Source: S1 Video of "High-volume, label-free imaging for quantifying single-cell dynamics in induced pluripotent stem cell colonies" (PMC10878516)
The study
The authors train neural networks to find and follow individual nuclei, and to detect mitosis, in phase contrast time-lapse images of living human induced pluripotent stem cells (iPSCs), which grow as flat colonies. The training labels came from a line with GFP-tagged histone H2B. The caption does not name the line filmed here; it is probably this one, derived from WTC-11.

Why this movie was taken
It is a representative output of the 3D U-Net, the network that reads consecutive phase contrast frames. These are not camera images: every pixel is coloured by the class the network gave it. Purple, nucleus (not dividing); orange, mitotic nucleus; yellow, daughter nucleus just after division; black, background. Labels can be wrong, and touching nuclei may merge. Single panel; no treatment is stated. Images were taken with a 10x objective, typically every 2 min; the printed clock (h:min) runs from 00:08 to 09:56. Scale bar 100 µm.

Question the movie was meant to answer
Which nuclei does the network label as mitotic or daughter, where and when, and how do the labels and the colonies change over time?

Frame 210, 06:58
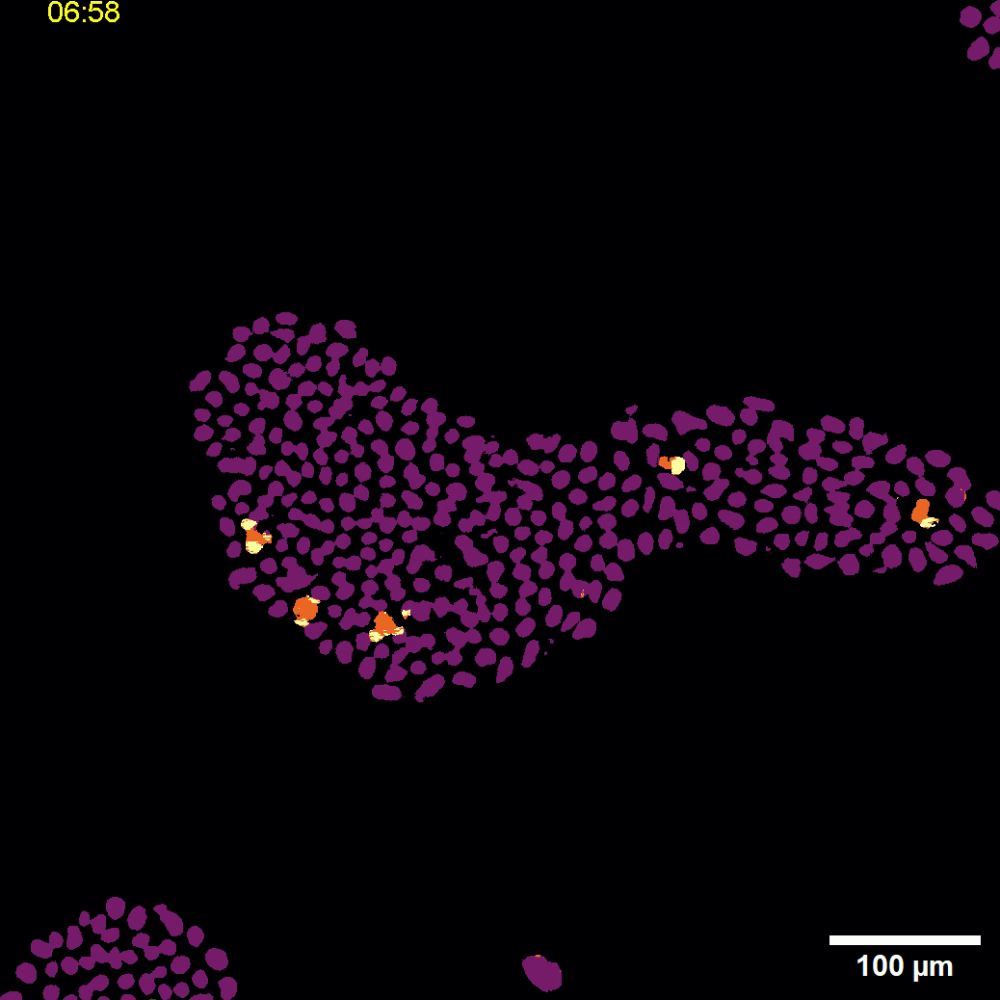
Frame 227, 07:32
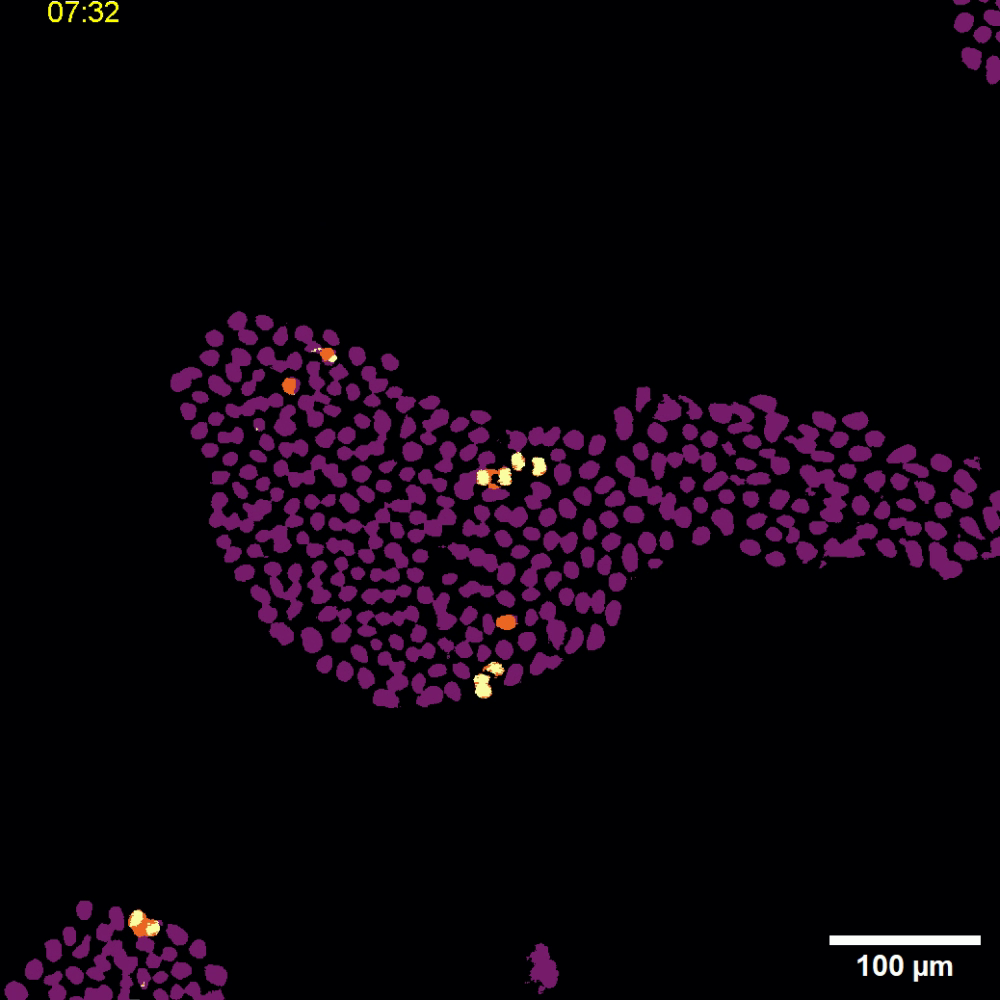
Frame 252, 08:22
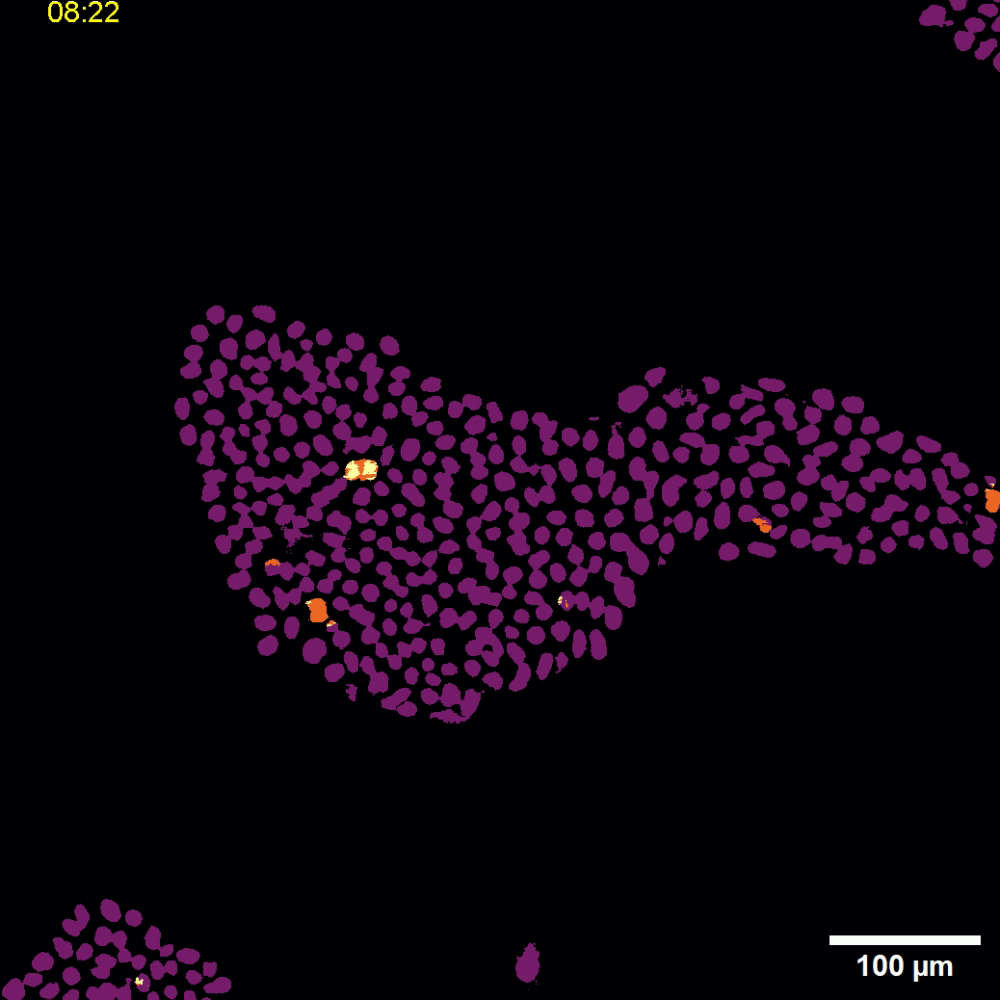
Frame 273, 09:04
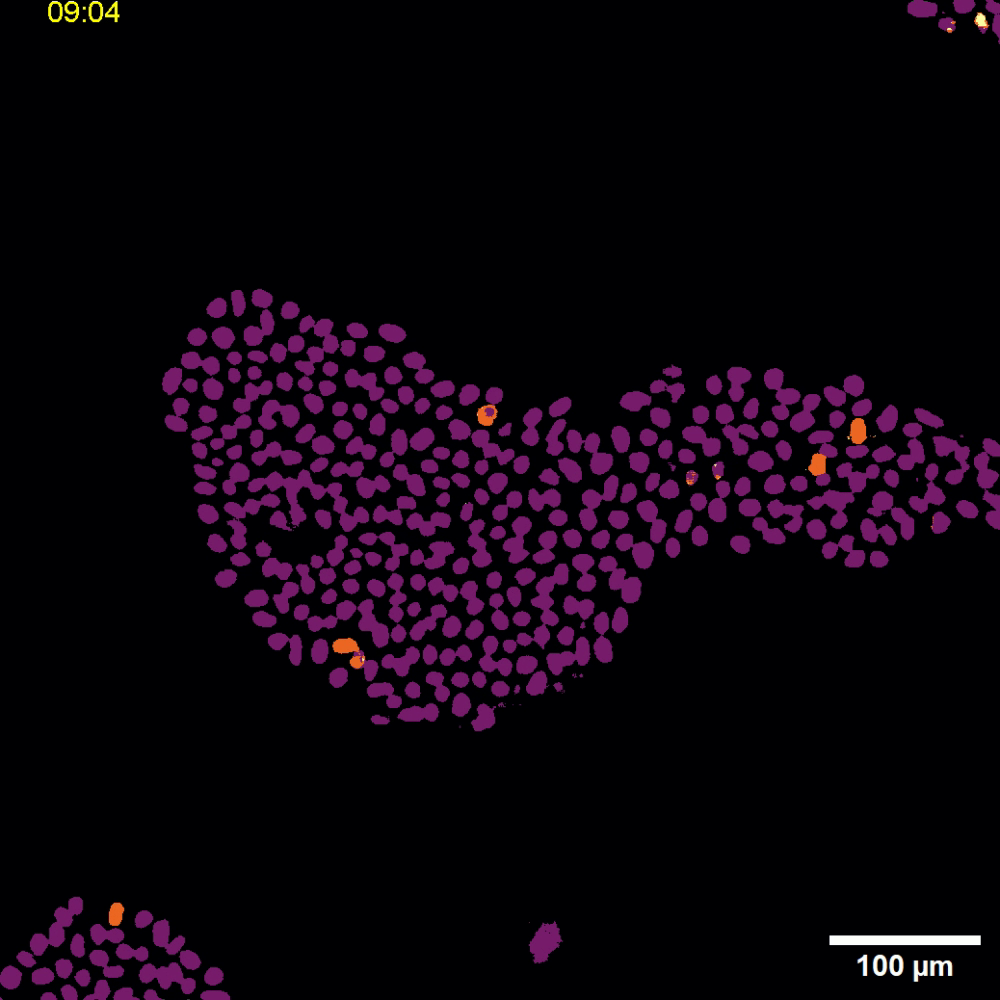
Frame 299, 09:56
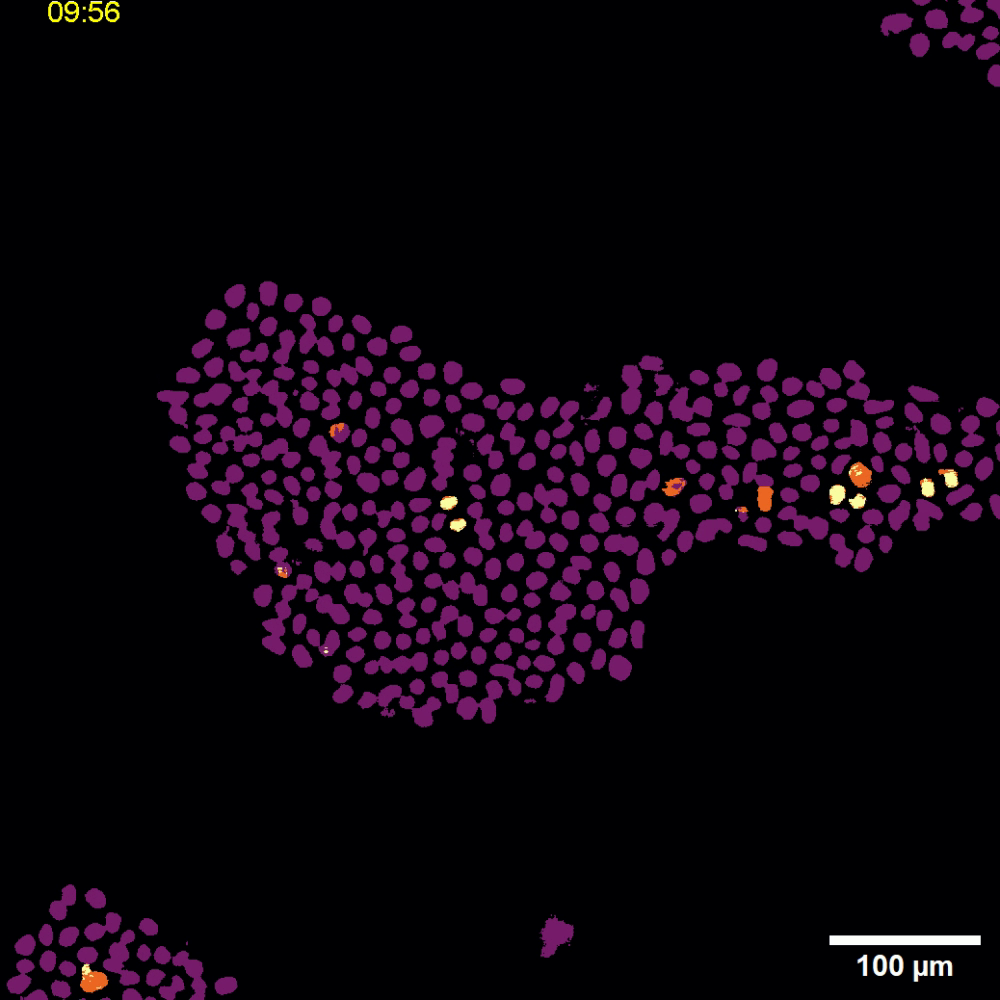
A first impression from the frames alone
A nuclear patch fuses, fragments and leaves a lasting nucleus-free gap. Seen: at 07:58 several nuclei in the left interior merge into one irregular smear. By 08:14-08:32 the label there is broken into fine speckle. From about 08:48 to the end a nucleus-free gap stays inside an otherwise closely filled sheet, and the notes never mention it. Established: dying or extruded epithelial cells fragment and leave a brief gap that neighbours normally close. Inference: one or more cells may have died, extruded or piled up here, and the network has no class for death. Another possibility is a living cell whose nucleus the network cannot recognise. The gap lasts over an hour, which is long for simple extrusion with rapid closure.

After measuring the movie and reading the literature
The empty patch is a software miss
A patch where one network stops drawing nuclei is not a bare hole in the stem-cell colony: phase contrast of the same field shows a grainy, bead-covered cell sheet there, and a second network still draws nuclei in the patch.

First, what could not be tested: these movies carry no death marker, no H2B-GFP and no phase contrast without overlay, so neither the nature of the beads nor their role as cause is proved. This is one event in one colony.

In the 3D network's output, nuclei at the left of the large colony merge from about frames 234-238, break into speckle and leave a void. Its radius, 15.0-18.4 px at frames 270-292, exceeds every earlier void in that lobe (maximum 14.3 px), then returns to 13-14 px by 294-298. The first reader's 'over an hour, to the end' is too long; about 45 minutes is supported. There are no duplicated frames.

The first reader's own test can be run: S3 Video is the same field and clock in phase contrast, overlaid with the 2D network's tracked nuclei. The movies register well. In the void, grey-level texture in 12 of 12 frames matches cell-filled areas, not bare substrate, and 2D nuclear coverage exceeds that of other voids in 12 of 12 and is at or above random discs in 10 of 12. So the sheet persists and the bare-hole reading fails.

Phase contrast also shows fine refractile beads appearing at about 236-246, spreading by 258-284 and overlapping the void. The patch stays within about 50 px, shrinks and was detected until frame 415; tracked nuclei occupy the area by 400-460. Drifting debris is unlikely.

Several measurements limit this. Beads were already dense at 252-264 while 3D coverage was still near normal. Of 19 bright-patch sites in this field, only this one shows sustained strong 3D loss; at another long-lived site the 2D labels fell more than the 3D labels. Beads are therefore not sufficient. Strict identity following is poorer here than in controls, 3 of 9 against 70% backwards and 5 of 9 against 72% forwards, so one or a few cells may have died, and some 2D objects may be spurious.

Dead-cell debris is the likeliest identity of the beads, as white regions on hESC colonies have been read in phase contrast. Vacuolated living cells remain possible, since no rounded dying cell was seen. Similar patches occur in S2 and S4 by eye.

The source paper already warns that debris obscures cells and that the 3D network is the less accurate, has no death class and did not quantify death. Figs 4 and 5 and S2 and S4 Figs do not show this event. It is an ordinary segmentation artefact, perhaps triggered by real local cell death.

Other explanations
1) Bare hole after death or extrusion: about 0.03; against, texture and 2D coverage. Death of one or a few cells without a hole is NOT excluded: strict colour following from frame 282 reached frame 234 or earlier for 3 of 9 objects at the site against 70% of 57 controls, and frame 330 or later for 5 of 9 against 72%; shuffled colours 0-5%. 2) Living cells turned vacuolated or granular: about 0.3 for what the beads are; beads brighten over about an hour across several cells with no rounded, haloed dying cell seen. 3) Drifting debris: about 0.05; against, the patch stays within about 50 px for over 5 h. 4) Focus or tile fault: about 0.03; against, control label coverage stays flat. 5) 2D objects there are spurious, made from beads: about 0.1 for most of them; the S2 caption reports spurious 2D objects from debris on the detector, and the opaque overlay hides what lies beneath.

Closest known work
PMC10878516 (source; opened): nearest; same debris and obscuration caveat and weaker 3D segmentation; it does not describe this event. PMC4743914 (StemCellQC; opened at passages): white regions on top of hESC colonies in phase-contrast video are read as dead cells and measured, shown even on a healthy colony; no nuclear network. PMC10563152 (opened at passages): label-free detection of apoptotic bodies in phase contrast, in nanowells rather than colonies. PMC6723258 (search listing only, not opened). Left as new: only the one documented case where the 3D labels fail and the 2D labels persist.

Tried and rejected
Void radius in a fixed rectangle included the colony margin (discarded). Lenient colour following called nearly everything continuous; replaced by a strict test with a shuffled-colour null, which came out worse at the site. Pooled brightness against 3D coverage was weak (Spearman -0.20); brightness against 2D coverage is uninformative because bright and coloured pixels exclude each other by construction. A general rule that bright patches erase 3D labels was tested and rejected (sustained strong loss at 1 of 19 sites). Drawn scale bars differ by about 8% although registration is best near 1.0. Could not be run: death markers, H2B-GFP, phase contrast without overlay. Searches for iPSC extrusion debris found nothing closer.

